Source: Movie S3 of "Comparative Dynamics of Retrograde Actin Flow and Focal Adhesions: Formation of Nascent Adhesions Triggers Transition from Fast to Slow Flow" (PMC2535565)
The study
The authors film cultured cells spreading on a surface and follow how the actin network moves near the cell edge and how this relates to focal adhesions, the sites where the cell attaches to the substrate. They also test drugs that affect actin or contractility.

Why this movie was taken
It is a drug test. A spreading mouse B16 melanoma cell that stably expresses GFP-actin (marks actin) is filmed in two modes. Left panel: enhanced phase contrast, background-subtracted and stretched to a narrow contrast range. Right panel: GFP-actin fluorescence of the same field, shown in grey. Each panel is about 29 µm wide and 44 µm high. Images in each mode were taken every 10 s, for 8 min 30 s in total. Cytochalasin D (2 µM), a drug that interferes with actin filament assembly, is added at 6 min 20 s; a label "cytochalasin D" is printed on frames late in the movie. No clock or scale bar is visible in the first and last frames.

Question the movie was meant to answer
Do the cell edge, the movement of material near it and the actin pattern differ before and after the drug is added, and if so how, where and how soon?

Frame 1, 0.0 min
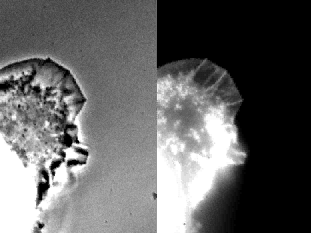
The melanoma cell is spreading by pushing out a lamellipodium, a thin sheet of branched actin whose filaments point their fast-growing barbed ends at the membrane. In cells like this, subunits add at the edge while the network slides back toward the cell body (retrograde flow), driven by membrane resistance and, deeper in, by myosin pulling. Focal adhesions grip this moving network and let polymerisation turn into advance. One frame cannot show flow or growth, so the drug-free minutes must supply that baseline. Cytochalasin D caps barbed ends, so it will test whether edge extension and inward movement depend on continued assembly.

The cell now has a broad, fan-like lamellipodium, several micrometres deep, along its free upper margin. GFP-actin is weak there because the sheet is thin, but a few straight bundles cross it and end at small corners of the edge. They are probably microspikes, parallel filaments growing at their tips, and the membrane between them looks stretched fairly straight. Behind the sheet, actin is patchy around the thicker interior; the saturated signal lower down mostly reflects cell thickness, not necessarily denser filaments. On the flank, folded, phase-contrasted protrusions are probably ruffles, where the margin has lifted or attaches poorly.

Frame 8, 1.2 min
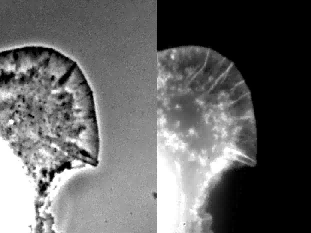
The cell is spreading by net actin assembly, and this gives the drug-free baseline: the upper margin advances about 2 µm in roughly a minute. The notch on the flank fills fastest, by nearly 4 µm. It is nearly straight by 0.7 min, then the whole side moves out as one smooth arc. Membrane between the microspikes catches up with their tips, so the corners soften, probably because branched assembly is now active along the whole edge.

The microspikes keep their tips at the advancing edge, consistent with tip growth. One is now kinked, perhaps because its tip drifted sideways while its base stayed held in the network. The folded flank flattens into the sheet, leaving paired bundles at its corner, and the saturated GFP-actin behind it dims. This fits thinning of the cell, as suspected, rather than filament loss. Below that corner the margin becomes a smooth concave arc, which suggests tension between anchored points. Within a few micrometres of the edge, GFP-actin texture already drifts inward at roughly 1 µm/min, a first sign of retrograde flow, though the unfolding sheet makes this rate approximate.

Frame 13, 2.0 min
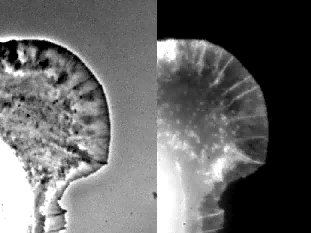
The cell keeps spreading, still drug-free, by adding actin along most of its margin: the side advances about 2 µm in 50 s and the top slightly more than 1 µm, steadily. At the same time the new network slides back: GFP-actin texture in the outer 3-4 µm moves toward the cell body at about 2 µm/min. So assembly at the membrane is feeding both protrusion and retrograde flow. The microspikes keep pace at their tips, and several on the side lengthen while a fainter one appears below them, as expected if filaments assemble at the membrane.

Further back, the kinked microspike loses its inner leg by 1.5 min, and many actin patches behind the sheet fade. Disassembly is likely, though thinning would also dim them. GFP-actin brightens strongly at the far upper margin from 1.7 min, alongside phase-dark clumps, so the sheet there is probably thickening or ruffling.

The paired corner bundles now look like one, probably zipped together. Below them a new thin sheet grows into the concave arc, and a second bundle-edged protrusion emerges further down. Tension in that arc, if present, therefore did not prevent protrusion.

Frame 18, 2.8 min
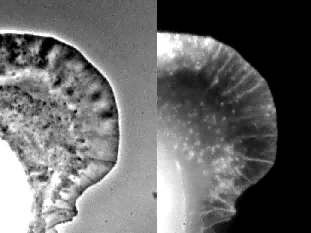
The lamellipodium is still pushing forward by net actin assembly, while its network flows inward. In phase contrast, dark streaks, probably thicker or denser parts of the sheet, condense near the advancing edge and shift toward the cell body. Those nearest the edge move roughly 1-2 µm/min, while patches 5-6 µm behind it hardly move after 2.5 min. GFP-actin agrees: its texture moves inward at about 2 µm/min in the outer few micrometres but only about 0.6 µm/min some 7 µm back. This fits retrograde flow that slows where adhesions grip the network, though the adhesions are unlabelled.

Meanwhile the side advances about 1.7 µm and the top about 1 µm, so the edge gains ground even as the network behind it moves back. The corner microspike straightens as its tip moves outward with the edge. The concave arc below fills fastest, by about 3 µm, and bundles on the lower protrusion converge at its tip. GFP-actin behind the corner breaks into speckles, probably as the fold spreads flat. At the top, the actin-rich band widens and its rear boundary sharpens.

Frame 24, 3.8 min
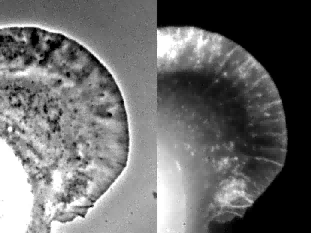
The lamellipodium is still advancing on net actin assembly, still drug-free, by nearly 2 µm on the side and 1 µm at the top in one minute. The cleft above the lower protrusion fills fastest. By 3.5 min its margin is nearly straight, while the protrusion's tip moves out about 3.5 µm. GFP-actin brightens behind that tip, probably where the sheet is folded or thick.

Along the upper flank, the few long microspikes give way to shorter, more numerous radial streaks, set off from a widening actin-poor zone. The outer network may be disassembling at its rear as the edge adds filaments, leaving a clearer boundary with the lamella.

The actin network keeps flowing inward along both the flank and the top, at about 2 µm/min in the outer few micrometres and well under 1 µm/min some 7 µm back. Not everything moves with it: one dense phase-dark patch on the flank stays within about 1 µm of its place as the edge moves on, then fades toward its rear from 3.7 min, leaving a compact dark spot at its outer end. Network probably slides past such a site, or is slowed there by local grip on the substrate.

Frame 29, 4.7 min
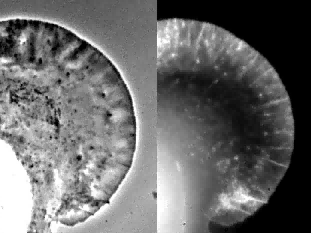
The melanoma cell is still extending its lamellipodium by net actin assembly, still drug-free, by about 1.5 µm on the side and 1.3 µm at the top in 50 s. At the top, the saturated GFP-actin band dims and resolves into radial streaks from 4.3 min, so the thickened or ruffled sheet suspected earlier is probably spreading flat. Bleaching is unlikely to explain such a local loss.

Retrograde flow continues through this outer zone, with GFP-actin texture moving inward at roughly 1.3-1.8 µm/min near the edge and about 0.5-0.7 µm/min 7 µm back. Phase-dark streaks at the top become radial by 4.2 min. Their inner ends stop at the pale band, which hardly moves, consistent with network being slowed or dismantled at the lamella boundary. On the flank, the dense patch's inward tail keeps fading but its compact spot remains. It and several neighbours stay fixed as the edge advances, perhaps at substrate attachments.

The lower protrusion moves out fastest, about 3 µm. Sheet fills its jagged underside into a smooth arc by 4.7 min, while bundles still converge at its tip.

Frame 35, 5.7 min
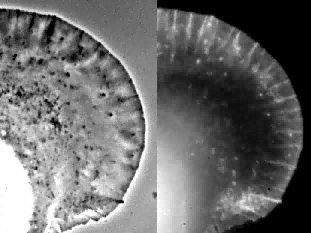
The melanoma cell is still drug-free and keeps extending its lamellipodium by net actin assembly, by about 1.7 µm on the side and 1.5 µm along most of the top in one minute, slightly more at its far end. This steady spreading is close to the last baseline before cytochalasin D. The matching flow baseline is an inward movement of GFP-actin at about 1.4-1.9 µm/min in the outer few micrometres, falling to about 1 µm/min at 4 µm and 0.3 µm/min at 7 µm behind the edge.

At the top, the diffuse GFP-actin dims further while discrete radial bundles stand out from 5.2 min, some ending at small corners of the edge. Filaments are probably being gathered into microspikes as the thick sheet flattens. One phase-dark streak there keeps its inner end within about 1 µm of its place and broadens sideways at the rear, as if arriving network is slowed at the lamella boundary.

Several fixed phase-dark spots coincide with GFP-actin spots and hold still as the edge and the flowing network leave them behind. This supports, but does not prove, actin anchored at substrate attachments.

The lower protrusion's tip advances about 2.5 µm around one dominant bundle, while the GFP-actin cloud behind it thins out.

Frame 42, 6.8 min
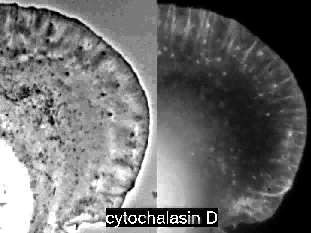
Cytochalasin D stops protrusion and inward flow together, almost at once, as expected if capped barbed ends can no longer add the actin that pushes the membrane out and the network back. By 6.3 min, when the drug arrives, the flank has moved out about 1 µm and the upper margin slightly more. GFP-actin in the outer 4 µm still flows inward, at roughly 0.8 µm/min, already slower than a minute earlier. By 6.5 min the whole margin has stalled and the texture only creeps inward at 0.1-0.2 µm/min.

A phase-dense patch touching the flank edge at 6.0 min draws clear of it by 6.3 min, in step with the drug-free flow. After that its remnant shifts little and fades, while a compact spot beside it stays fixed. Existing network is therefore not swept away once assembly stops, so myosin pulling is probably not the main driver of flow near this edge, although adhesions could also hold the stalled network. In Swiss 3T3 cells, cytochalasin D likewise slows rearward bead movement far more than myosin inhibitors do (PMC5299216).

Radial GFP-actin bundles persist, so the drug has not dissolved the filaments within 30 s. The corner bundle had already curved by 6.3 min, its tip swept along the margin as sheet filled in below, so that bending is not a drug effect.

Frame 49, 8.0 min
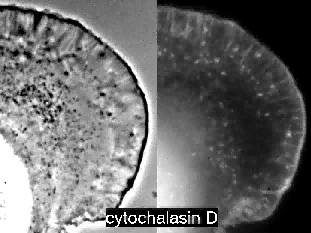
Cytochalasin D now holds the cell in arrest and then lets its actin margin slip back. From about 7.0 min the phase-dark rim retreats, by 8.0 min roughly 0.4-0.7 µm at the top and 0.2-0.3 µm on the flank, very little compared with the earlier advance. Along the top the cell's outermost outline lags behind, and low pale-grey bumps begin to show outside the rim by about 7.8 min. The network creeps inward only at about 0.2-0.5 µm/min near the edge, so the fast flow has not returned.

The radial GFP-actin bundles gradually fade and shorten, including the corner bundle, while compact spots just behind them persist and stay fixed. Actin signal falls in the lamellipodium but rises slightly in the lamella and cell body, so bleaching is not the cause. Bundles probably shrink because capped barbed ends no longer replace lost subunits, whereas anchored actin resists, though focus could contribute.

A thicker phase-dark rim and a continuous GFP-actin line develop along the margin, most clearly on the flank. The sheet's edge may be thickening as its network loosens or is compressed. In 3T3 cells fixed after cytochalasin D, the diffuse edge network is likewise replaced by an actin rim (PMC5299216). At the lamella boundary, a dark arc sharpens from 7.3 min and holds position. Deeper in, string-like clusters, possibly organelles, scatter into granules.

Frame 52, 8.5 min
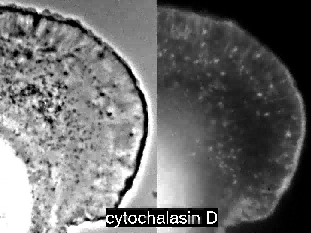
Just over two minutes into cytochalasin D, the cell still does not resume protrusion, and its actin margin slips back further, most at the top. There the phase-dark rim moves inward by another 0.5 µm or so, making up to about 1.3 µm since arrest, while the scalloped bumps outside it enlarge. The bumps hold only weak GFP-actin compared with the rim. They may be membrane lagging behind or small blebs as the actin network pulls away, but neither can be confirmed here. The flank rim has slipped about 0.5 µm in all.

The remaining radial GFP-actin bundles keep fading, including the corner bundle, while the marginal line brightens and broadens along the flank. Probably, capped filaments are being lost without replacement and the edge network is loosening or thickening, though focus may add to both changes. Compact actin spots and their phase-dark counterparts barely move and do not dim, so these sites, possibly anchored to the substrate, outlast the bundles. Network near the edge creeps inward at about 0.3-0.5 µm/min, with no return of the fast drug-free flow: near the lamella boundary, dark material gathers into short streaks, and deeper granules merely rearrange.

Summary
The melanoma cell spreads by assembling actin at its membrane. The lamellipodium pushes outward while its network moves inward and is slowed or dismantled near the lamella, probably where adhesions hold it. From 0 to 6.3 min the flank advanced about 12 µm and the upper margin about 9-10 µm, fairly steadily. By 2.0 min the flank notch had become a smooth arc, with microspikes keeping their tips at the moving edge. From about 1.2 to 5.7 min GFP-actin in the outer few micrometres flowed inward at roughly 1.5-2.3 µm/min, slowing to well under 1 µm/min some 7 µm back, while a few compact spots stayed still. By 4.7 min shorter radial streaks filled an actin-rich outer zone ahead of an actin-poor lamella.

Cytochalasin D at 6.3 min stopped both advance and fast inward flow by 6.5 min, as expected if assembly at barbed ends drives both. From about 7.0 min the actin margin slipped back, by about 0.5 µm on the flank and up to 1.3 µm at the top. By 8.5 min most radial bundles had faded, leaving compact actin spots and a marginal line.

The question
The movie answers the question well for this one cell. The edge answer is clear: steady advance (0.0, 2.0 and 4.7 min) gives way within about 10 s of drug addition to arrest (6.5-6.8 min), then slight retreat of the actin margin (7.0-8.5 min). Inward movement changes in the same step: near-edge flow, already down to about 0.8 µm/min just before the drug, falls to 0.1-0.2 µm/min by 6.5 min. Later only a slow creep of 0.2-0.5 µm/min remains. The one patch seen leaving the flank edge did so before the drug acted.

The actin answer is fairly clear but slower: radial bundles persist at 6.8 min and are mostly gone at 8.5 min, when spots and a marginal line dominate. Actin signal falls in the lamellipodium while it rises in the lamella, so bleaching does not explain this, though focus may contribute. There is no vehicle control, and the slowing of flow just before addition is unexplained.

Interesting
1. At least two flank spots, phase-dark and GFP-actin-positive, stay within about 1 µm of their place from 4.7 to 8.5 min, through both the drug-free flow and the loss of bundles. They could be small adhesions whose actin turns over slowly, or endocytic or podosome-like sites. I am confident they are fixed, less so of their identity. Image paxillin, clathrin and cortactin by TIRF, with actin FRAP.

2. GFP-actin puncta in the lamella are about 30% more numerous at 8.5 than at 6.8 min, as phase granules also spread there. Cytochalasin D makes actin foci in other cells; alternatively, a focus shift reveals existing spots. A dimmer background cannot explain it, because the background there brightens. Confidence is low to moderate. Track puncta at constant focus, with vehicle and washout controls.

3. At 8.5 min a thick phase-dark rim follows the margin, with scalloped, actin-poor bumps outside it at the top, first visible near 7.8 min. Network may be collapsing inward from the membrane, perhaps pulled by myosin. I am fairly sure of the rim, unsure of its cause. Add a membrane marker, measure height, and pretreat with blebbistatin.

